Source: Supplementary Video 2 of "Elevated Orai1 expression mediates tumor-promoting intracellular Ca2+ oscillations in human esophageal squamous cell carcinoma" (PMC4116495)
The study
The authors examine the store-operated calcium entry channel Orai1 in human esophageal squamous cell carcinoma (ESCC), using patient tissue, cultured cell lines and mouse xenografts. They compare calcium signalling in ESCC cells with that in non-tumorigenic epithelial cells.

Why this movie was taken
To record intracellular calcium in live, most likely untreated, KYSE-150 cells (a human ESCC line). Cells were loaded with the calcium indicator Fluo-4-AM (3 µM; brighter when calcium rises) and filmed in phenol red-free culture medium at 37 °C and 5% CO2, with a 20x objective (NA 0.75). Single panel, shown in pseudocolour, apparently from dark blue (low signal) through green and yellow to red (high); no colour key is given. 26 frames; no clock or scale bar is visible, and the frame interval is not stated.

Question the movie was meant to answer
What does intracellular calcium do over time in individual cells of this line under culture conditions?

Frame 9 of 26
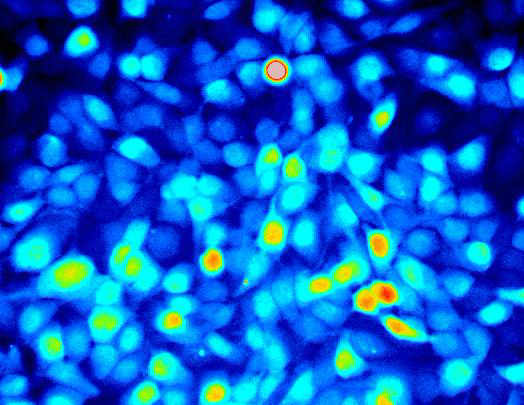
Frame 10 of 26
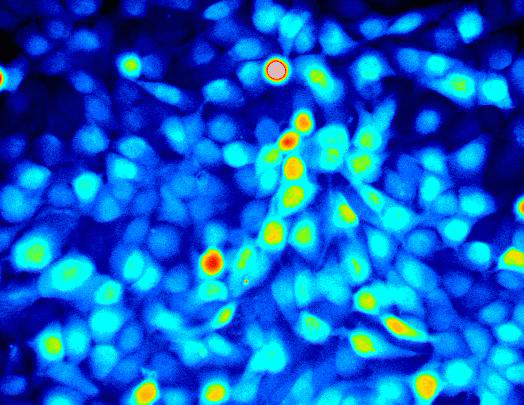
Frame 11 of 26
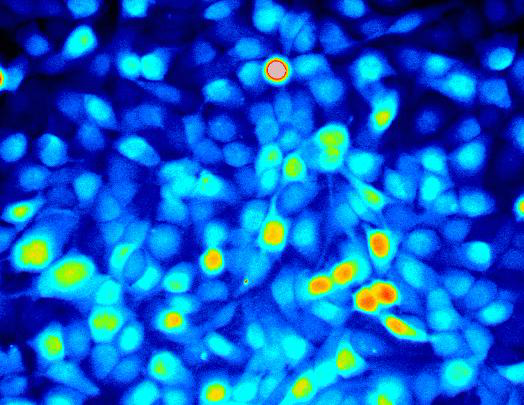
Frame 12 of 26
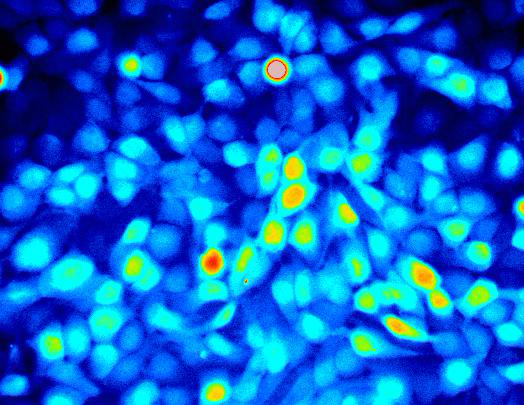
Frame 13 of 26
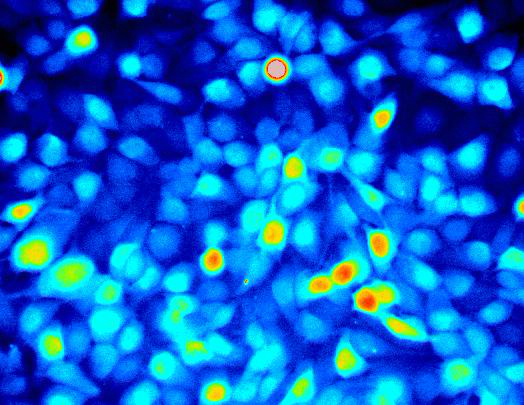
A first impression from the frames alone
Rare spikers fire together with a touching partner: two pairs each show their one obvious large spike in the same frame. Seen: both upper-chain cells go from low to near the top of the range in frame 10 and are low again in frame 11. Two adjoining cells right of the lower-right cluster do the same in frame 12. I see no comparable spike in any of the four in other frames. Inference: shared timing between two-frame alternators is cheap, because there are only two phases, but for cells that fire about once in 26 frames it is much less likely by chance. Rare spikers are therefore the better test for gap-junction IP3/calcium passage, released ATP or shared recent-sister state, even though the common oscillators look independent. Caveat: only two pairs, picked by eye. Each 'pair' could also be one folded or binucleate cell, and missed spikes between frames are possible.

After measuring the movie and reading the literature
Six once-only calcium spikers form three touching pairs
In one movie of esophageal cancer cells, the six cells found to give a single large calcium spike form three touching pairs, two firing in the same frame and one in consecutive frames, but three pairs in one field cannot show why.

No test of cause can be run on these files, and only one field of untreated KYSE-150 cells was available. What follows is a timing result from three cell pairs.

Strong oscillators here alternate high and low every 2.0-2.5 frames. The paper gives about 0.024 Hz, so a frame is probably near 20 s (my inference), and spikes are barely sampled.

The first reader saw two touching pairs light up once, together. The pixels agree: the upper pair goes from under 0.3 to about 0.7 in frame 10 and back, and the lower-right pair does so in frame 12, with no other large rise. Each pair has two bodies with a dip between. Overall brightness is constant, so it is not an exposure change.

Pairs picked by eye prove little, so I searched the whole field. Six of 52 large-event positions fired once, and they form three touching pairs. Two fire in the same frame; the third, missed by the reader and partly cut by the top edge, peaks in frames 16 and 17. Time shuffles expect 0.35 coincident pairs, p about 0.001.

Several measurements weaken this. Shuffling times among the six cells gives p about 0.065. Admitting weaker single events, 2 of 11 touching pairs coincide. Cells with up to three events show a weak, unstable effect. Pooled over all cells, excess coincidence is absent at one threshold and present by time shift at others, so I cannot say frequent oscillators are independent. HET-1A gives 0 of 4 single-event pairs, with one loose setting in favour; the other two movies are nearly silent.

The likeliest reading, at about 50%, is a trigger crossing one cell contact. Order is visible in one pair of three and hinted at in another. Gap junction, sister bridge and ATP cannot be told apart. Chance keeps about 20%. Floating doublets or binucleate cells are less likely, because some cells leave a tail or precursor in place and the two bodies can differ in time, but without a membrane marker they remain possible.

The paper's Figures 3 and 4, supplement and searched text treat single cells only. Local clusters of neighbours spiking together are already described in mouse epidermis, 31% of events, and in fly discs. What is new is a small case in an esophageal cancer line. A fast recording with a membrane marker, gap-junction blocker and apyrase would settle it.

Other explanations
Shared state of sister cells without any transfer: 15%. For: pair geometry. Against: no division is visible; lineage untestable. (A sister bridge that passes calcium counts under the best explanation.)
Chance or selection: 20%. For: two of the pairs prompted the test, n=3, label p about 0.065, and 2 of 11 when weaker events are admitted. Against: shift p about 0.001, and the third pair came from the search, not the first reader.
Floating doublets in view for a frame: 8%. For: rounded bright bodies; the outline test is weak (0.04-0.24 of shifted outlines do as well, and one true oscillator fails it at 0.66). Against: residual or precursor signal in place in adjacent frames for at least three of six cells.
One binucleate or folded cell per pair: 7%. For: no membrane marker. Against: dips between bodies and, in two of three pairs, different time courses.
Global exposure change: excluded by constant mean brightness.

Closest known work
Nearest, opened (passages): PMC10140546, mouse epidermal basal layer; 65.9% of events are isolated single cells, 31.3% are clusters of two or more neighbours spiking within 10 s; Cx43 matters for large-scale coordination but not within local neighbourhoods. Same: touching epithelial cells fire together. Left as new: the case in an esophageal cancer line, and that the six single-event cells of one field all fall into pairs.
PMC5317010 (opened, passages): fly discs show spikes confined to neighbouring cells and gap-junction-dependent waves; its introduction cites uncoordinated oscillations and short-range waves in cultured epithelia.
PMC2857883 (not opened; abstract): ATP-dependent waves in A549 and PC3 monolayers; evoked rather than spontaneous.

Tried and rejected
Extending to cells with up to 3 events: weak; for example touching cells (240,236) and (233,260) fire at 4, 18 and 3, 7, 16, never in the same frame. Extending to weaker single events: 2 of 11 pairs. All cells pooled: no excess at threshold 0.25, some by time shift at 0.15-0.2, none by label there; at 0.1 an excess by both tests (328 against 301 and 304) that likely includes split peaks and blur. Thus the idea that frequent oscillators ignore neighbours is dropped.
HET-1A: 0 of 4 and 0 of 12 single-event pairs; up to 3 events 1 against 0.55 (p=0.44) or, at a loose threshold, 8 against 3.3 (p=0.0125), which favours coupling but may count split peaks. One touching HET-1A pair peaks at frames 3 and 4 but does not keep together later.
Two candidates (380,119 and 200,346) dropped out when events were counted from traces. Cell size as a sign of recent division: inconclusive. Outline test: weak.

